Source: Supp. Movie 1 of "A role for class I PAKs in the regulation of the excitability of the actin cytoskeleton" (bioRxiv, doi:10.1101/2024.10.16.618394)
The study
The authors block the kinase activity of class I p21-activated kinases (PAKs), which act downstream of the small GTPases Rac and Cdc42, with small-molecule inhibitors or mutant constructs in cultured cells, and examine the effect on the actin cytoskeleton and cell behaviour.

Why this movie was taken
It is the first, low-magnification look at a whole field of mouse embryonic fibroblasts (MEFs) before and after adding G5555, an ATP-competitive PAK kinase inhibitor (10 µM in the methods). It is transmitted light in a single greyscale panel, with no fluorescent marker. The methods say cells were plated on fibronectin-coated glass and that, for acute treatment, the drug was added carefully to the dish during imaging. The printed clock runs from 0 to 185 min; frames appear to be about 1 min apart (inferred from the frame count). The time of drug addition is not given in the text available and is not marked in the two frames seen. Overall background brightness differs between the first and last frames. Scale bar 100 µm.

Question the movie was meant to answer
Do the shape and protrusions of MEFs differ before and after G5555 is added, and if so, how and when?

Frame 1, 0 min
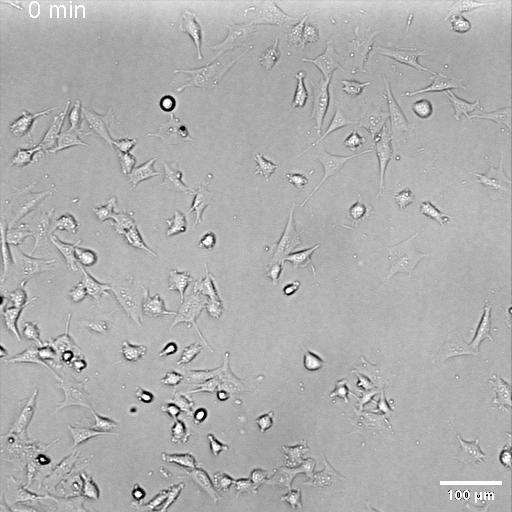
These mouse embryonic fibroblasts grip fibronectin through integrins and crawl by pushing out actin-rich protrusions while myosin II contracts the body and pulls in the rear. In fibroblasts generally, Rac drives branched actin assembly in lamellipodia, and Cdc42 promotes filopodia and polarity. Both also activate class I PAKs, which tune actin turnover (partly through LIM kinase and cofilin), contractility and adhesion turnover. G5555 occupies the PAK ATP pocket, so the experiment asks which parts of cell shape and protrusion need the kinase activity; Rac and Cdc42 can still signal through their other effectors.

The population is already mixed at this point, probably before drug. Many cells are well spread and polarised, with thin, low-contrast bodies, visible nucleoli and long tapering processes that suggest firm adhesion under tension. Others are compact and thicker, with scalloped or spiky margins, as expected of cells that are ruffling, still spreading or partly retracted. A minority are round and highly refractile: mitotic, loosely attached or dying, which one frame cannot separate. The cells are sparse, with loose clusters and plenty of open substrate, so most have room to protrude. Because spiky and compact cells exist at the start, a drug effect must appear as change within individual cells.

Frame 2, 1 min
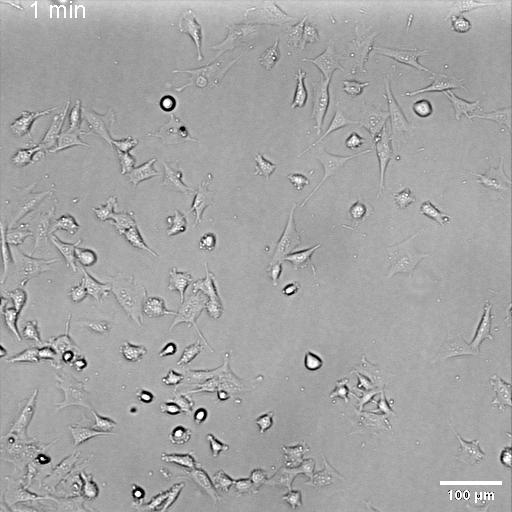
Most fibroblasts hold their shape over this minute, while a few release connections and processes quickly, as expected when actomyosin tension meets adhesions that give way. Near the lower-left clusters, two compact cells joined by a short neck separate: the neck is gone, and the lower cell has a rounded, refractile body inside a thin granular skirt, so it probably remains attached. The same frames could also fit a cell-cell contact breaking. Nearby, a polarised cell loses a process tens of micrometres long, and a cell at the field's left edge loses a shorter one. Losses that fast fit detachment and recoil better than gradual actin disassembly, though the release itself falls between frames.

Most long tapering processes persist, and compact cells change only modestly at their margins. With no synchronised response, this reads as ordinary asynchronous fibroblast behaviour, a useful baseline: isolated retraction or rounding later would not by itself indicate PAK inhibition.

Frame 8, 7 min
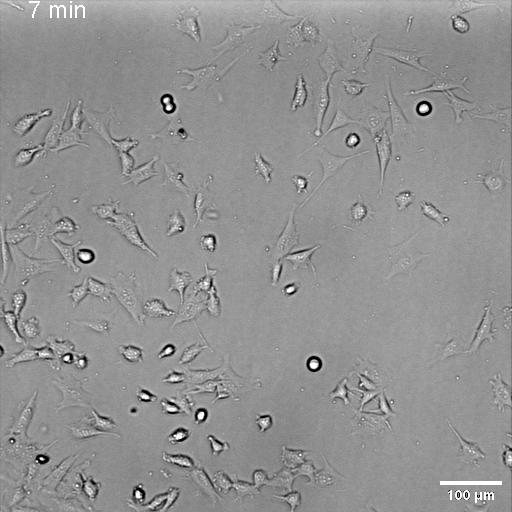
One fibroblast divides during this interval, which shows that at least one of the round, refractile cells was mitotic. In the upper left, it stays round until about 3 min, lengthens by 4 to 5 min, then pinches into two touching lobes by 7 min. That fits anaphase elongation followed by furrowing, which in animal cells is driven by a RhoA-controlled actomyosin ring; abscission normally comes much later.

Three other cells finish becoming compact spheres: the teardrop-shaped one at centre right within a few minutes, one in the upper right, and one beside a polarised neighbour at left. Mitotic rounding is plausible, but detachment could look the same.

The skirted cell in the lower left keeps remodelling its margin and ends compact, while a nearby spread cell withdraws a long process over several minutes, slower than the earlier recoils. Most neighbours keep their shape, so behaviour stays asynchronous, with no shared change that would mark a drug addition.

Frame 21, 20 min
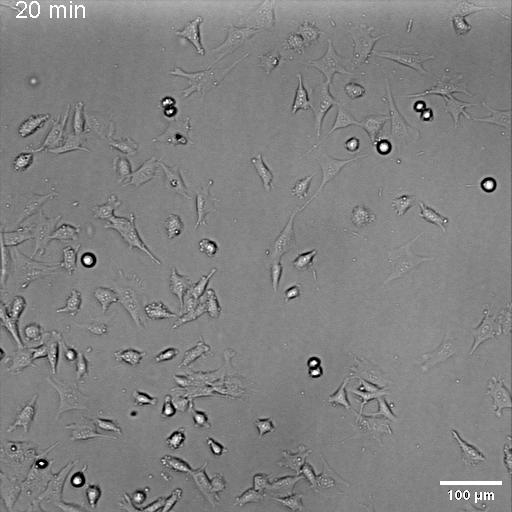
Cell division continues, strengthening the mitotic reading of several refractile spheres. The isolated round cell right of centre splits into two lobes between 11 and 14 min, and one at upper right follows at about 16 to 17 min. The first upper-left pair stays rounded and touching 13 min after furrowing, so its daughters have not yet respread.

Other cells dismantle their spread shape. A tapered cell in the upper right draws in its tail and becomes a sphere by about 14 min. A flat cell near the right edge does so by about 11 min, leaving a thin fibre on the substrate, and a cell at lower left rounds by about 16 min. Mitotic entry is likely, with adhesion loss and cortical tension driving rounding, but none of the three has divided yet.

Elsewhere, two joined cells at lower left part between 14 and 16 min and one contracts into a spiky body, while several compact cells lengthen and flatten. Rounding and spreading coexist, as expected of cycling, unsynchronised fibroblasts, and nothing yet marks a drug addition.

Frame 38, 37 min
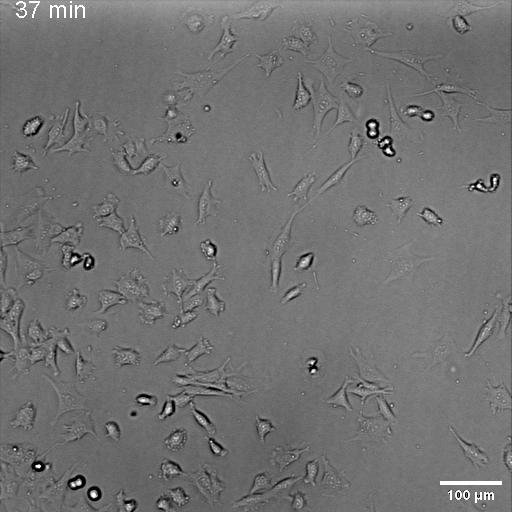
The fibroblasts complete several full rounds of mitotic rounding, cleavage and respreading, so the earlier rounding was mostly mitotic. Near the right edge, the cell that rounded by 11 min cleaves by 26 min, and its daughters become irregular and elongated by 31 to 37 min. The sphere beside the left cluster cleaves by 28 min and one at upper right at about the same time. A flat neighbour of the latter pulls in to a sphere by 26 min and is two-lobed by 37 min. In other animal cells, mitotic exit lowers cortical tension and lets adhesions rebuild, which probably drives this respreading. The pair right of centre turns knobbly from about 26 min and by 37 min is losing its round outline and showing a faint thin skirt, so it is probably starting to respread, late but alive.

Interphase cells still go both ways: a tailed cell at lower left retracts into a spiky, compact form at 32 to 35 min, while several compact neighbours flatten. All of this remains unsynchronised, and no shared onset marks a drug addition.

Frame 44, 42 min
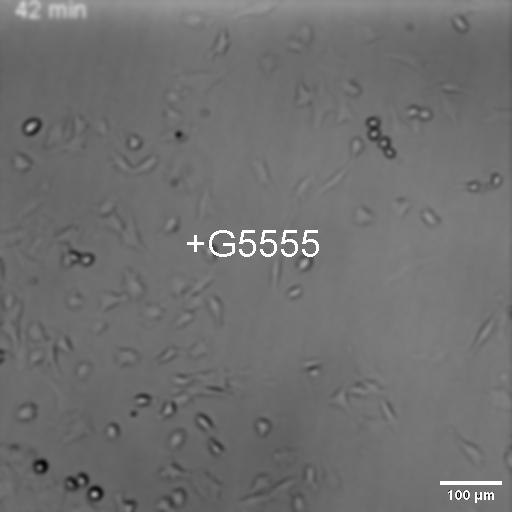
The printed label places G5555 addition at 42 min, so the cycling, rounding and retraction seen until now are the untreated baseline against which the drug must be judged. The fading of spikes and thin processes at the label is an editing blur of the 42 min image (it softens the clock too), not retraction.

Right up to addition, the fibroblasts keep up their asynchronous cycle of spreading, contraction and division. A refractile cell at lower left completes furrowing into two round lobes by about 38 min, while its neighbour rounds into a sphere. The daughters right of centre flatten into two elongated bodies at 39 to 42 min, about 26 to 28 min after they were cleaved, which shows how long untreated respreading can take. One member of the upper-left trio quickly draws in to a compact, refractile form at about 42 min, probably entering mitosis or losing adhesion. A cell in the central cluster lengthens and narrows, while its neighbours keep scalloped, actively remodelling margins and most polarised cells keep their tails.

A drug effect should now appear as a shift in many cells after 42 min, though medium addition could itself disturb them.

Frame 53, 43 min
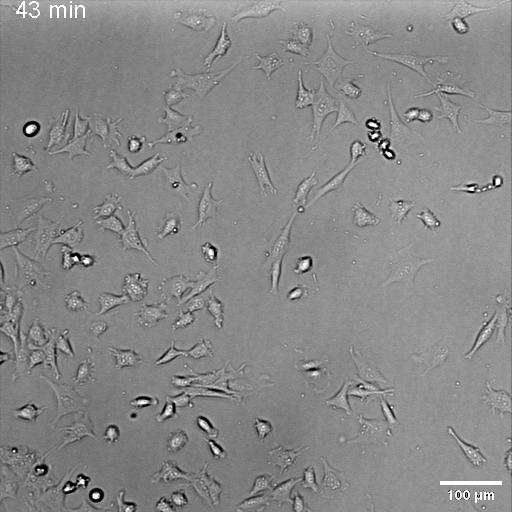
Within about a minute of the labelled G5555 addition, the fibroblasts show no clear collective change. The sharp images at 42 and 43 min agree cell by cell, allowing for a small jump of the whole field: the long spindle cells near the centre keep their tapered processes, the star-shaped cells above them stay spread, and compact cells keep spiky or scalloped edges. The blurred label between them is a held still, so it hides no cell behaviour, and the spikes that seem to reappear are not new protrusions.

The two pairs of freshly divided daughters that form a chain of four at upper right also hold their places, so adding medium did not visibly sweep away even weakly attached cells or trigger general retraction. Ordinary events simply continue, such as the rounding of an oval refractile cell at the upper left. This fits the short time: the drug must mix, enter cells and block PAK, and phosphorylation of its targets must then decay before actin and adhesions remodel.

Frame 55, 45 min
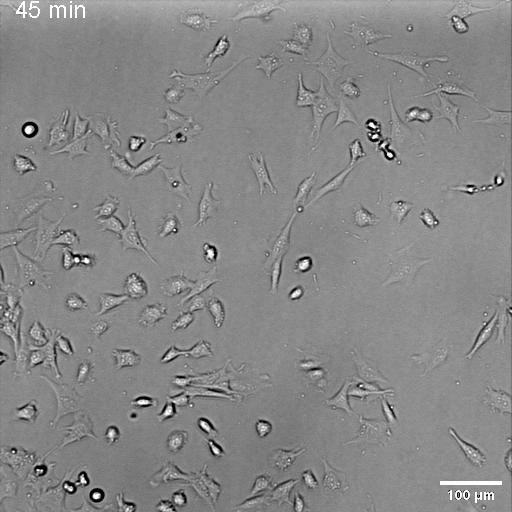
The fibroblasts now make their first shared change: within about 3 min of G5555 addition, many compact cells withdraw their margins together. In the lower-left and central groups, spiky or scalloped edges begin to shrink by 44 min and are smoother and tighter by 45 min, around thicker, more sharply outlined bodies. Isolated cells elsewhere do likewise, and one tapered cell at the top loses its leading process between 44 and 45 min. Most long spindle tails and broad, star-shaped cells persist, so this is loss of peripheral protrusions rather than wholesale detachment.

Actin assembly at the edge has probably fallen behind disassembly and contraction. Losing PAK signalling to LIM kinase would free cofilin to sever actin, and in other cells PAK can also restrain myosin light-chain kinase, but neither is measured here. The timing and breadth favour a drug effect over the earlier asynchronous retractions, although solvent, temperature or flow from the addition could also cause it, and a vehicle control would be needed.

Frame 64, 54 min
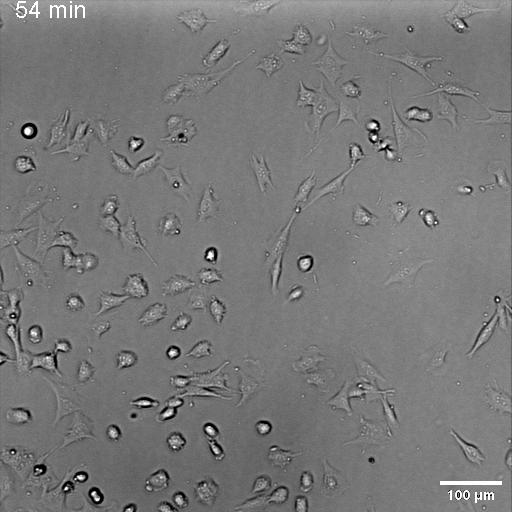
The early loss of protrusions turns into fuller contraction in a subset of fibroblasts, mostly by about 49 min, and then slows. In the lower left, two cells joined by a thin bridge separate by 47 min, one becoming a refractile sphere. An elongated cell in the central cluster pulls in by 49 min, and a spiky cell near the left edge becomes a smooth, thick oval. A few compact cells now have knobbly margins, possibly blebs, which would fit cortical contraction outpacing actin assembly at the edge, but this magnification cannot settle it.

The response is selective: long spindle cells and broad stellate cells largely keep their shape, perhaps because their adhesions are more mature. Recently divided cells, including the pair below centre that was cleaved at 12 to 14 min, flatten and spread by 54 min, and one daughter at the right edge opens a thin, rounded fan, so the conditions after G5555 addition do not abolish spreading. A sphere at lower left lengthens and begins to furrow at 53 to 54 min, so cleavage also starts in the drug. This argues against general toxicity or mass detachment.

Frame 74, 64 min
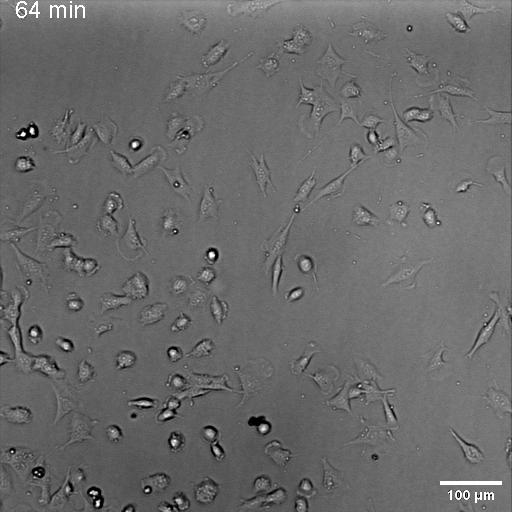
The fibroblasts now pass from withdrawing their edges to pushing out broad, smooth, thin lamellae, from about 12 to 18 min after G5555. The right-edge daughter enlarges its rounded fan from 54 min, a flat cell below centre pushes out a smooth lobe from 56 min, and a tailed cell in the left cluster opens a curved sheet beside its thinning tail at 56 to 62 min. Cells at the upper left form similar arcs from 57 min. Unlike the small spiky protrusions before the drug, each is one smooth front that keeps growing. This fits branched actin assembly driven by Rac through effectors other than PAK kinase activity, perhaps even enhanced by lost PAK feedback on Rac; neither is measured here.

Contraction continues elsewhere: two central cells round by 59 min, the lower-central bundle draws in its pointed process, and an upper-right spindle loses its long arms by 58 min. So protrusion has recovered in some cells while others still retract, and spindle cells are less resistant than they seemed.

The lower-left sphere finishes cleaving by 55 min and the isolated upper-left sphere cleaves at 59 to 61 min, so furrowing runs to completion after drug addition.

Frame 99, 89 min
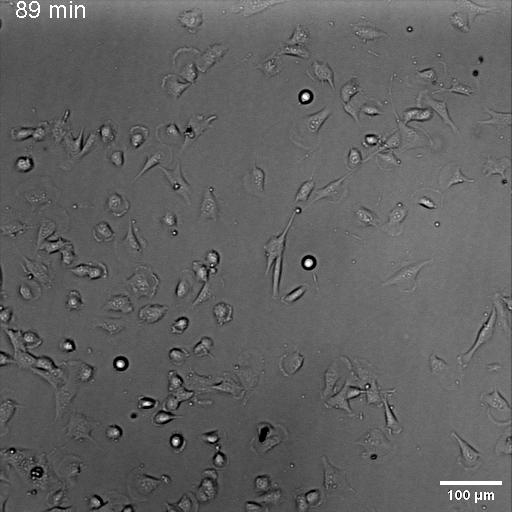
More fibroblasts now carry broad lamellae, some after giving up a tapered process, so the early withdrawal after G5555 was largely transient. Toward the top, a long-tailed cell loses its process by about 77 min, and the cells there then spread curved sheets. In the left-central group, a compact cell steadily opens a wide, ruffled margin by 81 min, and cells at left and right form rounded fans. Actin assembly is therefore probably active at these edges. Continued Rac signalling without PAK-dependent restraint could explain it, though recovery from the medium addition could also contribute.

The change remains uneven: a spindle cell and a stellate cell at right keep nearly the same shape, and some cells open a lamella while keeping their tail.

Mitotic-type rounding and spreading also continue. Three cells round into bright spheres between about 79 and 89 min, including the central teardrop cell, which leaves a thin fibre behind; none has visibly cleaved, so detachment remains possible. The refractile pair at the far left lengthens and flattens by 89 min, 25 to 30 min after its cleavage, so adhesion rebuilding still works in the drug.

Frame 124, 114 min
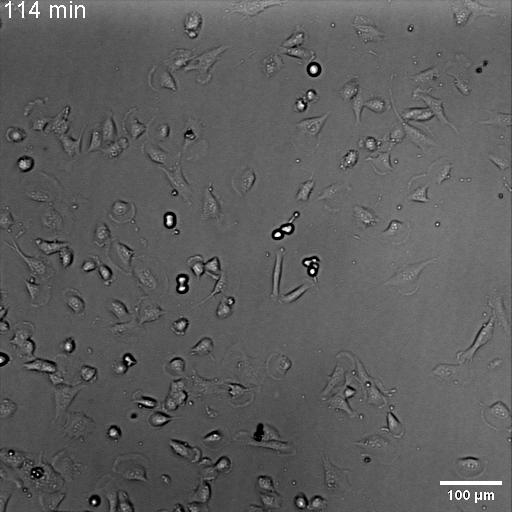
The fibroblasts keep passing through mitosis 50 to 70 min into G5555, so the drug does not block rounding, furrowing or the start of respreading. All three spheres left unresolved at 89 min, including the one with the thin fibre, cleave between 93 and 99 min, so they were mitotic rather than detaching. One spindle cell in the chain near the centre balls up by 93 min on a residual fibre and is two-lobed by 106 min, while its partner stays elongated. Another cell left of centre rounds by 106 min and cleaves by 114 min.

Several daughter pairs become knobbly after cleavage, probably from the cortical blebbing common at mitotic exit. Daughters dividing before the drug passed through the same stage, so it need not reflect PAK loss. The left-central pair already has one daughter flattening by 114 min, about 20 min after cleavage.

In interphase cells, smooth lamellae persist: a lower-right spindle becomes a rimmed oval with its body behind a curved sheet. But a left-edge cell extends a long process outward by tens of micrometres, so tapered protrusions can still lengthen.

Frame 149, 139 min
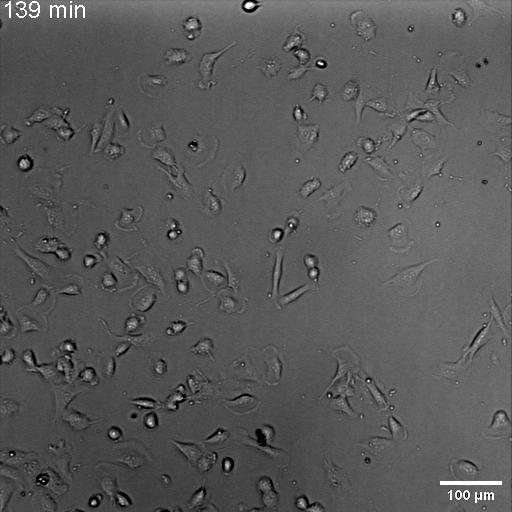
About 70 to 100 min into G5555, the fibroblasts are carrying mitotic exit further, rebuilding adhesions and protrusions after division, though unevenly. The lower-left daughters flatten by 122 min, then separate into two small spindles by 135 to 139 min, so polarisation and early migration remain possible in the drug. A bright sphere near the top cleaves by 118 min; one daughter elongates by 135 min while the other is still a small refractile body. One member of the neighbouring pair becomes a spread, spiky cell. The pair right of centre, on its thin fibre, is still rounded 40 min after cleavage.

The pair left of centre goes from knobbly at 118 min to smooth and thicker-bodied by 131 min, supporting transient cortical blebbing. The pair above it becomes more lobed and then looks smaller, so late blebbing or death remains open.

Interphase cells stay mixed: a broad, smooth lamella opens around the dark-centred cell at upper left, while a flat cell at lower left pulls its body away from a fixed tip, leaving a long curved process between 125 and 139 min. That fits a trailing retraction fibre rather than a new protrusion. New rounding at the top edge is probably mitotic entry.

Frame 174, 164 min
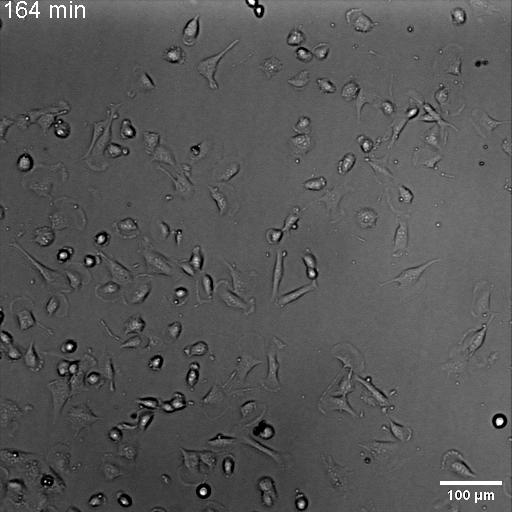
Nearly two hours into G5555, the fibroblasts still switch between protrusive, contracted and mitotic states, so the lamellae are not a fixed endpoint. The dark-centred cell at upper left loses most of its broad sheet between 145 and 164 min, and an oval cell below centre narrows into a waisted, elongated body that keeps a curved lamella at its end. Other cells keep or open curved lamellae, including one at far left and the fan above the lower-right cluster. Actin assembly and contraction probably still alternate locally with the inhibitor present.

The sphere at the top edge becomes two-lobed by 162 to 164 min, confirming mitosis. The domed, skirted cell at far right contracts to a rod by 156 min and a near-sphere by 160 min, probably entering mitosis. Of the daughters left of centre, one elongates and spreads from about 145 min while the other stays round, so adhesion recovery can differ between sisters; the fibre-bound pair right of centre shows the same split. The lobed pair above the first separates into small, elongated bodies, which favours delayed respreading over the death considered earlier.

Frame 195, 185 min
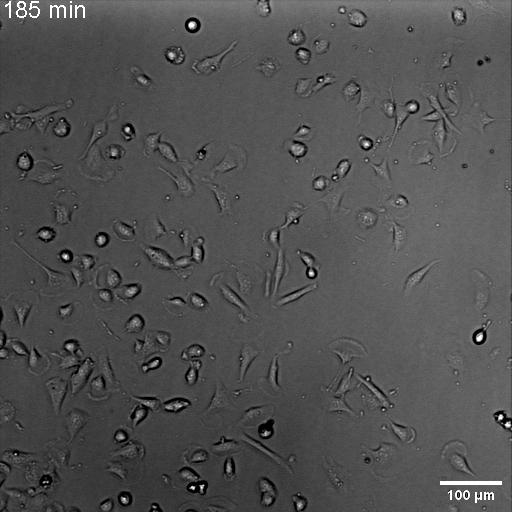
By the end, more than two hours into G5555, the fibroblasts are still dividing, contracting and respreading. The domed far-right cell that rounded at 160 min cleaves by about 178 min, confirming mitotic entry, and a sphere at the lower edge does the same. A teardrop-shaped cell near the top and an upper-right spindle draw up into spheres, the latter on a residual fibre; both are probably entering mitosis but have not cleaved.

Rounding can also be brief contraction: a rimmed, elongated cell left of centre retracts by 171 min and is flattening again by 175 min, without visible cleavage. Its smaller round neighbour, probably the lagging daughter, flattens too, about an hour after cleavage. Right of centre, one fibre-bound daughter has elongated while its sister is still round, more than 80 min after cleavage. Refractile cells at lower left open into elongated bodies, so adhesions still rebuild.

Some broad lamellae persist, including the lower-right fan, beside tapered cells. The clearest changes after G5555 remain the early shared withdrawal and the later smooth, curved lamellae, which the untreated cells did not show; without a vehicle control, this movie alone cannot assign either to PAK inhibition.

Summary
Fibroblasts balance Rac/Cdc42-driven actin protrusion against myosin contraction and integrin adhesion; PAK kinases normally tune this balance. Until the labelled G5555 addition at 42 min, the cells spread, retracted and divided asynchronously, many with spiky or scalloped margins and tapered tails. By 45 min many compact cells had withdrawn their edges together, and some contracted further until about 49 min, while most spindle and stellate cells initially held their shape. Protrusion had probably fallen behind contraction.

From about 54 to 64 min, cells began to push out thin, smooth, curved lamellae. By 114 min many bodies sat within or behind such sheets, so actin assembly at the edge had probably resumed, perhaps driven by Rac through other effectors. The lamellae came and went: some were lost or narrowed, some cells kept or lengthened tapered processes, and fans and spindles coexisted at 185 min. Rounding, furrowing and respreading continued before and after addition, so the cells remained broadly viable.

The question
Partly. Shape and protrusions do differ after addition. Edges first withdraw within about 3 min (42 and 43 versus 45 min), then smooth, arc-shaped lamellae appear from roughly 12 to 18 min and are common at 114 min, where the 37 min cells had mostly spiky or scalloped margins. Some persist at 185 min. The response is uneven.

This movie alone does not show that PAK inhibition is the cause: there is no vehicle control, and medium addition could explain the early withdrawal. Nor does it show actin, Rac activity or PAK-substrate phosphorylation. A fluorescent close-up of one MEF in the same study (Supp. Movie 2) shows the same order: small lobes collapse on adding G5555, then one large protrusion, marked by a ring of actin puncta, grows within about 10 min.

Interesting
Some cells become fan-shaped, with the body behind a crescent lamella (lower right, 185 min), resembling keratocytes. The sheets may be where travelling actin waves meet the cell edge: labelled cells in the study's other movies carry such waves, and MEFs can form ventral actin waves that engage integrins (PMC3206032). The shape is clear; the mechanism here is a guess. Image actin and Rac together at this scale, with vehicle and kinase-dead PAK controls.

The response looks biphasic, withdrawal then spreading. Rapid cofilin or myosin changes might precede a slower build-up of Rac-driven assembly, or the first phase might be an addition artefact. I am fairly sure of the sequence, since the close-up repeats it. Compare vehicle, G5555 and washout by perfusion, with timed phospho-cofilin and myosin light-chain measurements.

Cells keep dividing, and several pairs respread about 20 to 30 min after cleavage both before and after the drug. Later, some sisters diverge: left of centre one spread about 30 min before the other, and right of centre one was still round more than 80 min after cleavage. Division is certain; a drug effect on respreading is unknown, because the baseline is too short to catch such late cases. Time cleavage to respreading in longer untreated and treated movies, using paxillin and actin reporters, to test whether unequal adhesion inheritance explains the lag.

